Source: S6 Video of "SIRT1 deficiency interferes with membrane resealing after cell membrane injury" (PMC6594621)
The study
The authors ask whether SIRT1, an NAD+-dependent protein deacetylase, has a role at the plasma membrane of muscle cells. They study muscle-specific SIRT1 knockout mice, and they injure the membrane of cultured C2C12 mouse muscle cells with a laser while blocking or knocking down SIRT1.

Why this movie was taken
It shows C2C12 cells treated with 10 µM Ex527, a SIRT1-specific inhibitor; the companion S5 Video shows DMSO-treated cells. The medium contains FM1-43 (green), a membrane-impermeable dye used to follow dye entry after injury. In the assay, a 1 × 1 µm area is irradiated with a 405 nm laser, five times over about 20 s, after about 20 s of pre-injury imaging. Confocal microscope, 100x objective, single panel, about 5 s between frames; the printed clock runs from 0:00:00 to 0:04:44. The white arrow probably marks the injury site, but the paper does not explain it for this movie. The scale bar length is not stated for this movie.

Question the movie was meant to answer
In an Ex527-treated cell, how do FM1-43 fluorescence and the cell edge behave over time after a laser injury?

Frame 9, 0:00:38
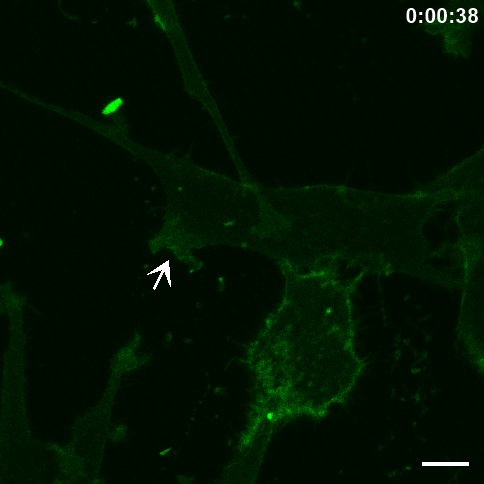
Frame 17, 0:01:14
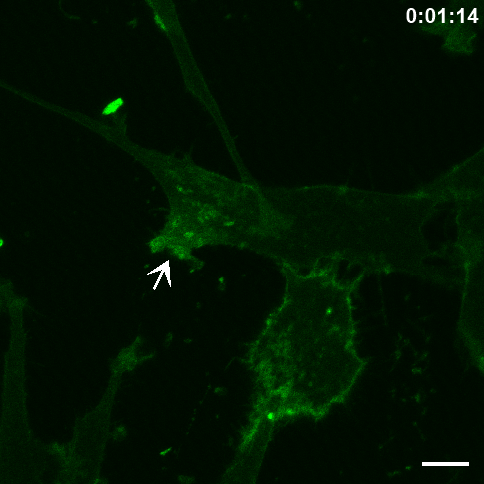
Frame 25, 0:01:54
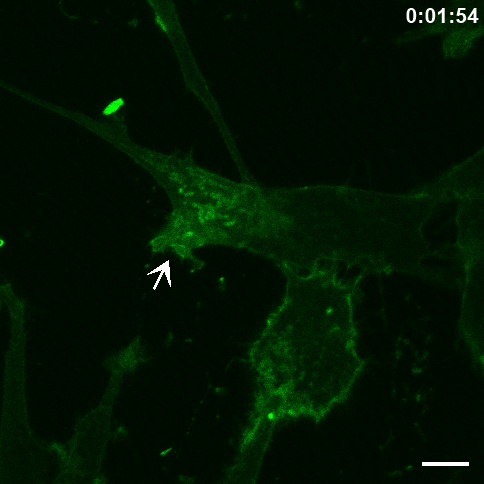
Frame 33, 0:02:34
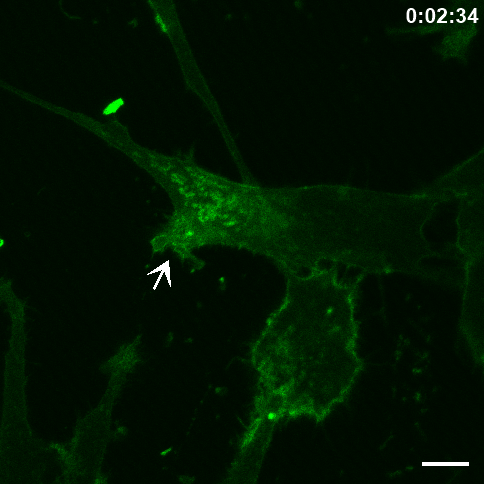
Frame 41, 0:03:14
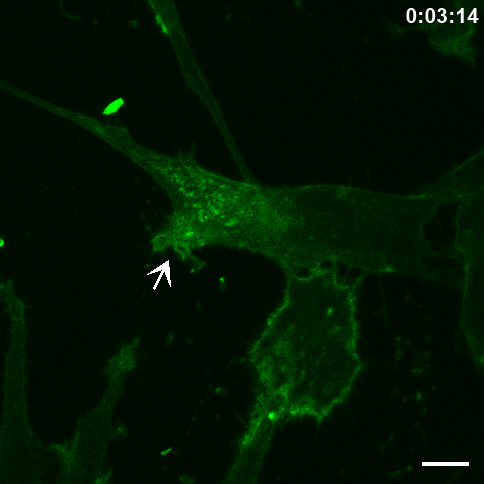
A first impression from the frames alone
Wound-edge protrusions flood with dye, hollow into rings, then condense into clumps. Seen: both protrusions fill with FM1-43 by 0:38-1:04, show thin folded outlines around dimmer interiors by about 1:39-2:34, look like closed rings by about 3:34-3:54, and become compact bright clumps by 4:34-4:44. The rest of the margin stays attached. Inference: the cell may be making and retracting small blebs, or curling and crumpling ruffles by actomyosin contraction, which would isolate or gather damaged membrane at the edge. One optical section cannot separate these. Established from other work: injured cells can bleb, shed or contract membrane around wounds. The background does not mention this sequence.

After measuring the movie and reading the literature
Wound-edge lobes turn ring-shaped, then crumple
In one laser-wounded muscle cell, two flaps already present at the edge took up dye, looked hollow for about one minute, and ended as bright clumps while the measured edge of one drew back; why this happened was not tested.

What is not settled comes first. The movie has one plane, no actin or myosin marker and no matched control lobes, so cause and mechanism could not be tested. The claim covers two of two lobes in one Ex527-treated cell.

Those lobes are present beside the arrow before injury. Both fill with dye from about 0:38 and brighten about 3.5-4 fold by 1:14 while a neighbouring cell barely changes. The left lobe then shows a bright rim around a dimmer middle from about 2:19 to 3:34, the right from about 3:04 to 4:04; both fill in again and end as bright clumps. The reader's sequence is therefore there, although the lobes are out of step.

How strong is it? A ring score at a single moment is not specific, because textured cytoplasm scores as high. In a stricter rise-and-fall test the right lobe passes, the left just misses, and 1 of 160 sham positions passes. Profiles agree: right-lobe walls of 126 and 100 enclose about 51 at frame 43, and the inside is 80-106 by frame 56.

Blebbing is unlikely: the lobes pre-exist, stay angular and do not inflate. The left lobe's outer edge moves inward about 7 pixels; the right lobe's edge was not measured. I favour thin lamellae thickening and folding as the edge draws back, at about even odds. One piece of support failed on checking. Thin fibres outside the lobes reach beyond the original edge and sweep about, so most look like growing filopodia, not fibres left by retraction. That makes closing ruffles or macropinocytic cups a stronger rival. A focus or height change is also possible: an uninjured cell's rim contrast drifts a little, although the debris measures disagree.

An unwounded neighbour's process shows a small ring late in the movie. It is visible by eye but fails the same ring test, and has no clump stage. It hints that wounding is not required; it does not show it.

None of five other movies shows the sequence, but none has comparable lobes at the wound. Nothing can be said about Ex527.

The paper reports dye entry and inward membrane movement, and says only that Ex527 is similar; Figure 3 has no Ex527 panel. Compacted membrane and filaments at muscle wounds are known. What is left is a descriptive sequence in one cell: real, unreported, probably ordinary edge behaviour, and of low interest.

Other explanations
1. Ruffle closure or macropinocytic cups at an active wound edge (about 0.25). For: closed rings, and sweeping filopodia-like processes at the same edge and time. Against: no ring moves inward as a free vacuole; both fill in place.
2. Focus or height change alone (about 0.17). For: left-cell rim/interior ratio drifts 1.19 to 1.33; one plane only. Against: lobes hollow at different times, A's edge moves, and debris metrics disagree.
3. Blebbing with retraction (about 0.05). For: outline round a dim middle, then shrinkage. Against: lobes pre-exist, are angular and do not inflate.
4. Dye redistribution without shape change (about 0.03). For: A's mean dips 72, 60, 73. Against: recession of A.
5. Gain or splicing artefact: not supported; neighbour is steady and no frames repeat.

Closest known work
Nearest: PMC7409186 (opened, passages): human muscle cells after laser damage; electron microscopy shows sarcolemma extensions and disorganised membrane compacted outside the wound within minutes, and FM1-43-stained filaments are mentioned. Same: membrane-dense material and filaments at a muscle wound edge. Left as new: only the order filled > ring > clump in two pre-existing lobes of one cell. PMC6594621 (source, opened): dye entry and inward membrane movement; no rings. PMC8355319 (opened, passages): macrophage ruffles curl, close, or reach spheres and collapse back when PI3K is inhibited; same geometry, no wound. PMC6802926 (opened, passages): annexins bend and constrict membrane at holes; review. PMC11507850 (abstract only): circular ruffles look like rings. PMC10831942 (opened, keyword search without match): C2C12 laser lesions, caveolae.

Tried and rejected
Ring score at one moment: not specific. Strict temporal test: B passes, A just misses, neighbour fails, 1 of 160 shams passes. Fibres as retraction fibres: withdrawn. Neighbour ring as proof that no wound is needed: downgraded to a visual hint. Whole-cell rim/interior focus test: only the left cell was usable. Rod centroid for drift: contaminated by the moving cell. Left-cell sham failed at the border in checks, rerun in a check (0 of 40). S5 arrow corner and uninjured pole: no ring-to-clump sequence. Literature searches 23-26, 28, 29, 32, 37 gave no direct match.

